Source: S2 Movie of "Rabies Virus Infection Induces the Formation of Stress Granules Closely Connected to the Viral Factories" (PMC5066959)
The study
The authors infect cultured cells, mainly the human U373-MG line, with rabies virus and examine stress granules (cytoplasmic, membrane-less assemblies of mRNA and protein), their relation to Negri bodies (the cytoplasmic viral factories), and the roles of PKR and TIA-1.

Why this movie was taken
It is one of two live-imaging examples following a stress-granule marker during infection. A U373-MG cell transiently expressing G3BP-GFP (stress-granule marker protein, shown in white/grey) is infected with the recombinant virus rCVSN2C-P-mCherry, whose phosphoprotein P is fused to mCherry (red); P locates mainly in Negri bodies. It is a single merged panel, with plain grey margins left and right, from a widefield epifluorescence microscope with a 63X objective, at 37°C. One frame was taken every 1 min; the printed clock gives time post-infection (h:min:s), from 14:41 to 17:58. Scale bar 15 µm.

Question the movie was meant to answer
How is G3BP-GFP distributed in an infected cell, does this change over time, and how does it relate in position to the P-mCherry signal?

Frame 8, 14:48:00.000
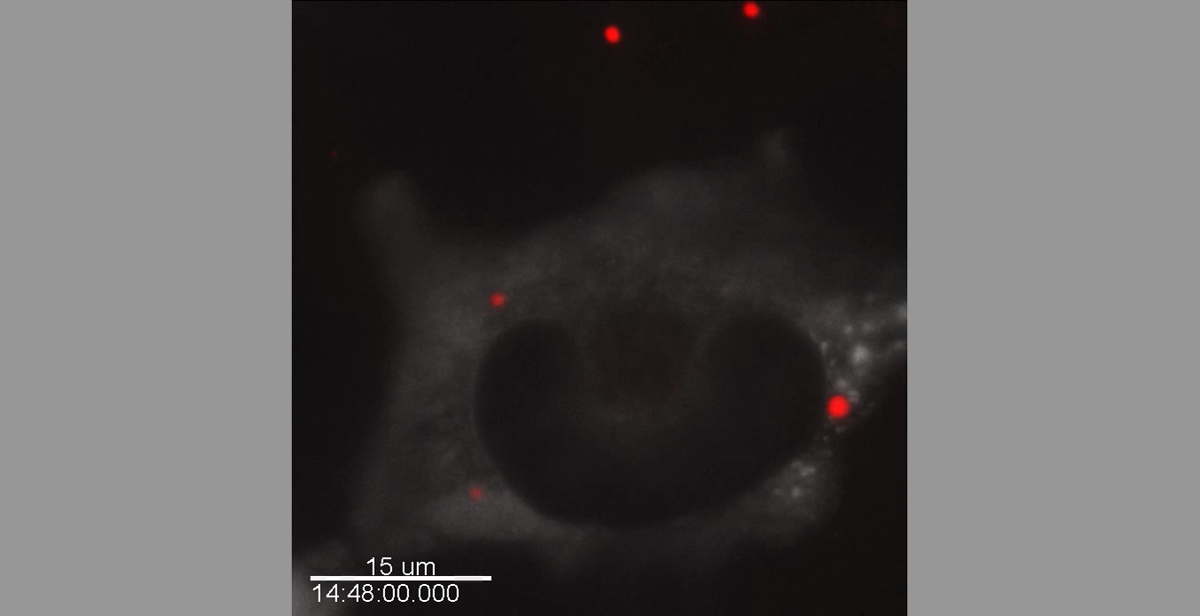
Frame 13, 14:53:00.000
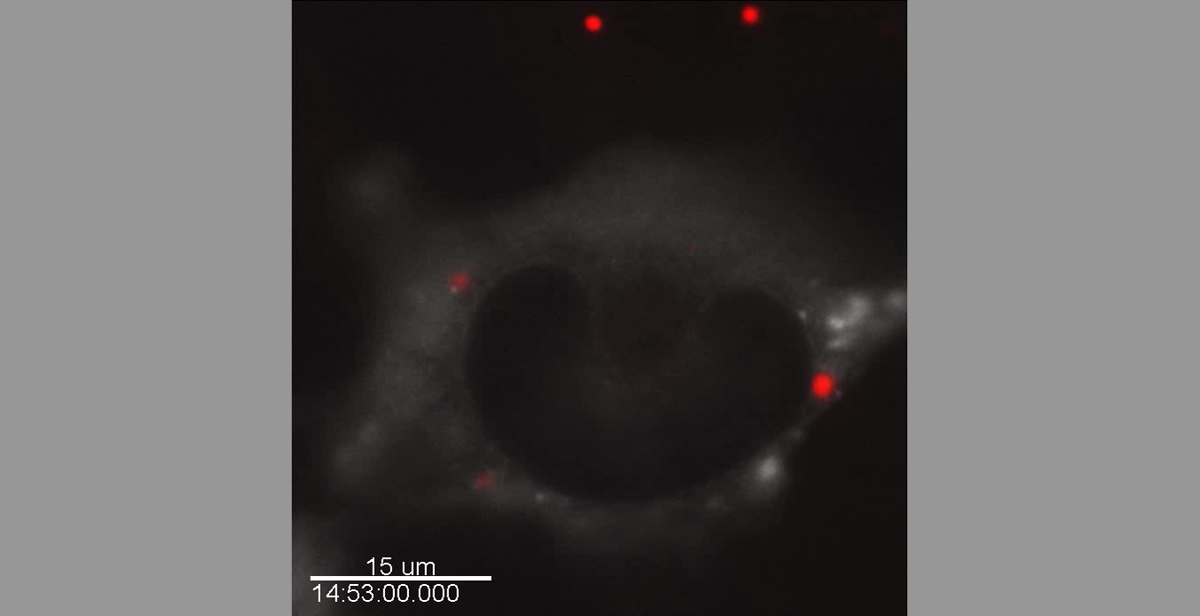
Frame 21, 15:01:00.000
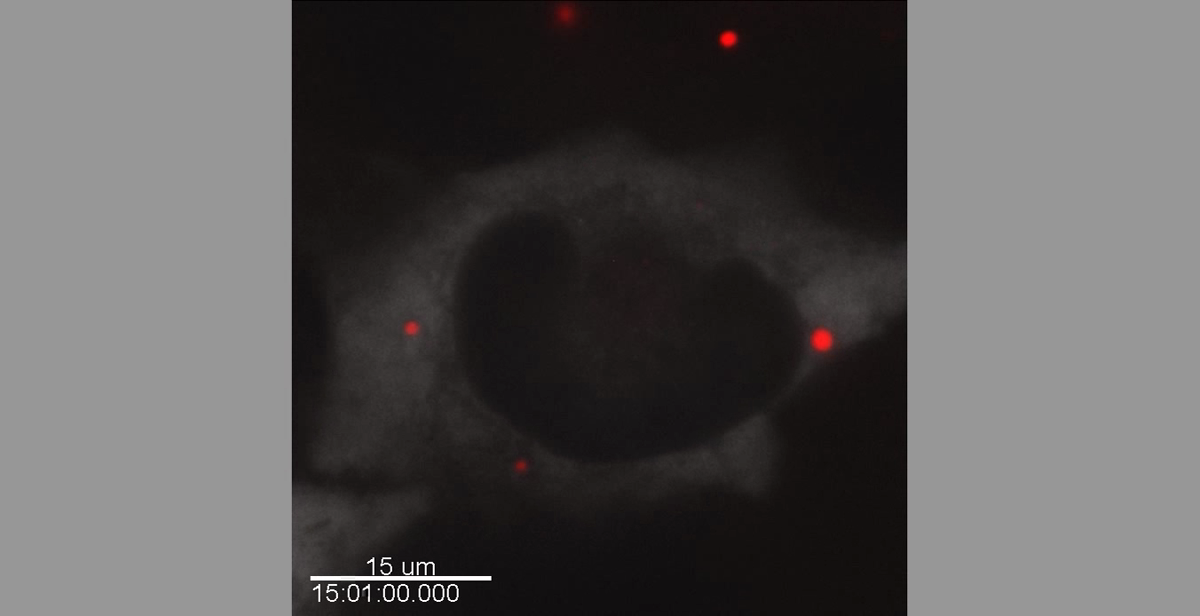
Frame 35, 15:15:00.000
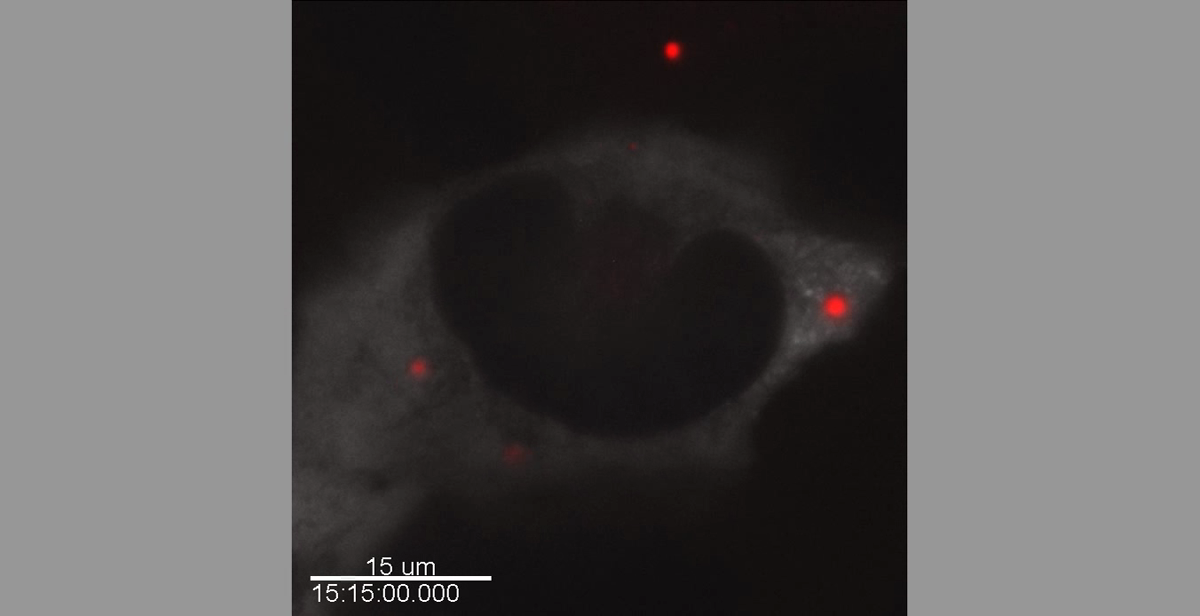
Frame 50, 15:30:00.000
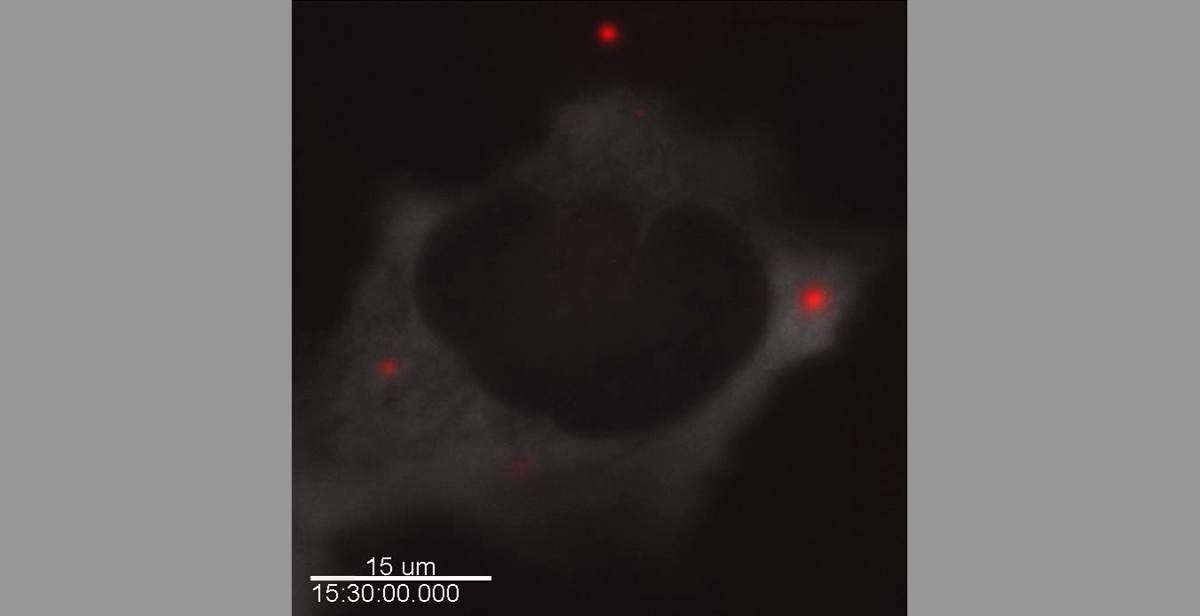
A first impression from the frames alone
Each granule-free pause lasts about as long as the round before it. Frames and notes: round 1 (about 13 min) is followed by a pause of about 15 min, and round 2 (about 8 min) by about 9 min. Round 3 (about 77 min) is followed by at least 68 min without granules, until the recording ends. The two complete pairs have a pause/round ratio slightly above 1, and the third, cut off by the end, is compatible with it. Inference: an inhibitor that accumulates during arrest and decays afterwards, such as GADD34, could set a refractory time that scales with the preceding arrest. A clock with a fixed period would not give this. The notes list the durations but do not draw this relation. Only two complete pairs exist, so coincidence is quite possible.

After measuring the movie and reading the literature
Granule pauses matching granule rounds: too few pairs
In one rabies-infected cell, stress granules came and went three times and the longer of the first two rounds was followed by the longer pause, but two complete pairs in one cell, with a ratio that changes with how granules are scored, do not show that a round sets the length of the pause after it.

The test the claim most needs, round against following pause in many cells, cannot be run here: one cycling cell is available, with two complete pairs. The one robustness test that could be run, changing the granule threshold, came out against the title's 'about as long'.

Stress granules in this rabies-infected cell form and dissolve three times. Frame by frame at raised gain they are present in frames 7-18, 35-42 and 52 to about 129-130, separated by gaps of 16 and about 9 min and followed by 68-69 min without clear granules until recording stops. The first reader's durations are right to within a minute or two. The longer of the first two rounds precedes the longer gap, and the cut-off third pair does not contradict this.

An automatic score keeps that order at all ten thresholds but moves the pause/round ratio from about 1.5 to between 2.4 and 7 as the threshold rises. Dim early and late granules shorten rounds and lengthen gaps. Focus worsens in the second gap and a weak signal rise is already present at frame 51. In the last gap the detector fires along the cell border, probably an edge effect, and a faint late patch stays unclassified.

Chance cuts both ways. The by-eye match would arise in only about 4-15% of independent draws, or 2-10% with the third pair; the rank order alone in about one in six. But the relation was chosen after seeing the data and the match is lost under automatic scoring. The first two rounds begin around the large Negri body and are small; the third fills the cell with some 55 to 100 times more signal, so duration and total amount cannot be separated. Peak signal does not predict the pauses: rounds 1 and 2 peak almost equally. A fixed period is excluded for this cell, with onsets 28, 17 and at least 147 min apart.

The S1 movie gives no pair: one cell has a single round to the end and its neighbour shows none in sampled frames.

The paper reports the cycles in three of ten cells and Fig 4B shows this one, without durations or this relation in the passages read. Cycling with GADD34 feedback is known from hepatitis C virus through reviews; the original could not be opened. GADD34, translation and eIF2-alpha phosphorylation were not measured in the filmed cell, so mechanism is untested.

Verdict: real, irregular cycling of a known kind; a refractory time that grows with the round is possible but unsupported, about 8%.

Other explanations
1. Refractory time scaled by the preceding arrest through GADD34 or another eIF2-alpha phosphatase feedback (about 8%; untested). For: order, and a permissive third pair. GADD34 opposing eIF2-alpha phosphorylation in HCV cycling is described in reviews; prior stress raises GADD34/CReP and limits later granule maintenance (PMC5520719). Against: no readout of it in the movie; round 2 is largely local and round 1 starts locally, so whole-cell arrest is not shown for them. Population p-eIF2-alpha stays about five-fold raised at 8, 16 and 24 h (Fig 2D), though averaging would hide single-cell cycles.

2. Pause set by amount of granule material. Integrated burden has the same order as duration, so the two cannot be separated. Against an amplitude version: rounds 1 and 2 peak almost equally (8,841 and 8,548) while their pauses are 16 and 9 min.

3. The last interval is a terminal change (late infection, lasting adaptation, loss of trigger), not a refractory pause (about 35% for that interval alone; compatible with the best explanation). For: no clear granules for 68 min. Against: recording ends too early to tell.

4. Focus and detection limit: shift the durations by minutes but do not create the rounds.

5. Fixed-period clock: excluded in this one cell.

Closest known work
Nearest opened paper: PMC5066959 (source). Same: this very cell and its assembly-disassembly cycles. Left as new: only the measured durations and the untested round-pause relation in one cell.
- PMC4996823 (review, opened) and PMC6513825 (review, opened): summarise Ruggieri et al. 2012, HCV granule/translation oscillation with GADD34 opposing eIF2-alpha phosphorylation. Same: virus-driven cycling and proposed feedback. Differs: other virus; no round-pause relation in the passages read.
- PMC3873964 (Ruggieri et al. 2012): opening attempted, not in the open collection; whether it tests a round-pause correlation is unchecked.
- PMC5520719 (opened): earlier stress raises GADD34/CReP and limits later granule maintenance. Differs: imposed stress, no spontaneous cycles.
- PMC3355096 (opened): no passage matched.
- From memory, a lead only: a 2022 study of a stochastic stress-response switch with GADD34 mRNA as memory; not found in checks.

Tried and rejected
- Ratio near 1 as a robust constant: rejected, 1.4 to 7.0 under automatic scoring.
- Fixed-period clock: rejected in this cell (28, 17, at least 147 min).
- Rounds produced by focus: rejected; the focus shift falls inside pause 2.
- Detections in frames 133-145 as granules: they follow the cell border, judged an edge effect, not proven.
- First counting pass was noisy, replaced in checks.
- S1 granule cell as replicate: no pause. S1 neighbour as an extra cell: no clear round in sampled frames; the same measure flagged one frame (171) there, where the image shows diffuse signal and the neighbour's bright granules nearby, while it gave 5,654-6,713 px in the granule cell.
- Literature search for a round-pause correlation: nothing relevant returned; not proof of absence, and the main HCV paper could not be opened.

